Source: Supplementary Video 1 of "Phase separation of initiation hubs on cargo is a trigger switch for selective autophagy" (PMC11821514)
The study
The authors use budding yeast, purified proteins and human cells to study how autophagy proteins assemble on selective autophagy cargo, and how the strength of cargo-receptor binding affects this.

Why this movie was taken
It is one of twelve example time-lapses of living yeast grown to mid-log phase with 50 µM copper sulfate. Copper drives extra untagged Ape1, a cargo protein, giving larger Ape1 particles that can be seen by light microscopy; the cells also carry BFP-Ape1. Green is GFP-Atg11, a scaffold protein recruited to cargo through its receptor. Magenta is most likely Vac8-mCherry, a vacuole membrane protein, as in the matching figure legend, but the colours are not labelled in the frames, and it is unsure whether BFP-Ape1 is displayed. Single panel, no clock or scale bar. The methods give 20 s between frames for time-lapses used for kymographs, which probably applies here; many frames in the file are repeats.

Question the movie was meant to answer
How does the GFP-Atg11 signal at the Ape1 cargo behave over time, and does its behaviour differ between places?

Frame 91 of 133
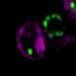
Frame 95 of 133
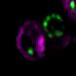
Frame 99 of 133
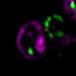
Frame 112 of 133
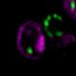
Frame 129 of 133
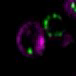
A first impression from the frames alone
Late in the movie the flank coat straightens and its tail refills as the vacuole membrane runs alongside it. Seen: the tail is very weak at several earlier moments (22, 52-63, 91). From 99 on it carries a spot or bar in most images (99, 110, 118-129, with thinning at 112), and the flank becomes a straighter bar. Over the same period the vacuole outline becomes smoother and runs close and roughly parallel to it. The notes tested coupling one step at a time and found none; this slower alignment could be missed that way. Inference: a contact zone may be spreading along the membrane, with Atg11 redistributing to follow it, rather like wetting or zippering. Total flank Atg11 does not clearly rise, so this would be a change of distribution rather than recruitment.

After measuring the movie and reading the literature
Vacuole nears cargo; coat spreading not shown
In 1 of 1 yeast cell examined for this event, the vacuole edge moves about 0.2 micrometres closer to the cargo over about a minute, while the autophagy scaffold facing it does not clearly gain material or spread, and any link between the two is weak and unproven.

The claim that a contact zone spreads cannot be tested in 3D here: there is one plane of one cell, with no control lacking Vac8. The tests that could be run give a mixed but mostly negative answer.

The cargo carries a broken shell of the scaffold Atg11, brightest on the side facing the vacuole. The first reader saw its lower tail refill and its flank straighten late, as the vacuole came to lie alongside. The file holds 31 distinct images, and the same cell appears in Extended Data Fig. 2d with 2-s steps, so it probably spans one minute.

Seen in 1 of 1 cell: the vacuole edge moves about 2 pixels, roughly 0.2 micrometres, toward the cargo in all 18 ways of drawing it, and a second method agrees. The vacuole becomes less elongated, so rounding is the simplest cause, but tilt was not excluded. In four other cells no approach holds under both colour corrections.

The tail is weaker evidence. Relative to the flank centre it starts at 0.40, dips to 0.33 and returns to 0.40, without trend in twelve of twelve definitions; raw tail signal falls. Against this, the tail rises relative to the whole ring, from 0.78 to 1.00, and follows the narrowing gap. That ring average includes the far side, which nearly disappears; against the facing half alone the rise is not significant. The flank is slightly flatter late in 15 of 15 fits, but the strength depends on the rows used.

Is there a link? The tail-to-centre ratio does not follow vacuole distance overall or at any lag. Its step changes do track the gap (p 0.04), yet not the vacuole edge alone (p 0.46); the gap shares pixels with the tail. Signs are those expected from wetting, so a small effect remains possible. In other cells the contact coat narrows in 3 of 4 and widens slightly in 1 of 4. Even late, about four pixels separate coat from membrane here, whereas three other cells show overlapping signal.

The paper already reports that clusters at the vacuole contact are the most stable and brightest and plots them as immobile bands. The nearest outside paper shows Atg11 particles bending the vacuole membrane. What is left as new is one slow approach in one cell. I judge it ordinary, the refill mostly a return from a low point plus loss elsewhere, and the spreading reading unsupported. Z-stack movies of several cells, with and without Vac8, would settle it.

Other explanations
A) Contact zone spreads along the membrane and Atg11 follows (wetting/zippering), about 12%. For: tail/ring rises as the gap narrows, step signs agree, flank slightly flatter. Against: raw tail falls, tail/centre has no trend, contact coat narrows in 3 of 4 other cells. About 4 px still separate ridge from magenta edge, while Videos 7, 9 and 11 show white overlap at contact, so this arc may not be in contact in this plane. In Video 5 edge/centre green does correlate with gap in the wetting direction (rho -0.65, -0.42) and in Video 11 under one correction (-0.59; other -0.25), but both coats narrow overall.
B) Focus or tilt change as the main cause of everything, about 18%. For: far side loses most green (E 36 -> 7, SE 139 -> 64, NW flank only 189 -> 155), late cargo displaced 1-2 px. Against: ring radius stable at 9.1-9.7 px.
C) Bleaching plus compression as sole cause, about 5%. For: both colours dim. Against: edge shift survives every threshold and channel.
D) Persistence of vacuole-facing clusters (the paper's result): NW flank relative to ring 1.90 -> 2.17 -> 2.37. It would raise tail/ring without spreading and is part of the best explanation.

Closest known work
Nearest outside the source: PMC8664900 (opened in passages). Atg11-GFP-muNS particles bind Vac8 and strongly bend the vacuole membrane around themselves, with Vac8 redistributed to the contact. Same: Atg11-Vac8 contact and membrane conforming to a particle. Differs: artificial particle, not followed over time in the passages read, no Atg11 following the membrane. PMC11821514 (source, opened): stable contact clusters, mobile clusters elsewhere, redistribution to the contact under rapamycin; no slow spreading with membrane distance found. PMC12674472 (opened): authors' summary, hubs rearrange at the cargo-vacuole interface. PMC8433588 (abstract only): storage droplets wet the plant tonoplast from inside; analogy only. Left as new: one approach of about 0.2 um over about a minute in one cell, without demonstrated Atg11 response.

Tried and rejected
First vacuole-distance map (fixed magenta threshold) was contaminated by colour bleed under green spots. It gave the opposite gap trend (rho +0.39) and a tail-gap rho of -0.31 (p 0.09); replaced by row-wise edges. Radial green-to-magenta peak distance failed in the main movie (0.4, 3.0, 1.0 px) and is not used. The automatic contact sector in the main movie is scattered, so its spread is not used. A ray-based edge/centre measure in the main movie falls slightly, 1.83 -> 1.66, but its centre lies on the dim tail, so it is not a test of the tail. Vacuole mask area falls, but bleaching can do that. Supplementary measurement of gap in other cells is unstable between bleed corrections.

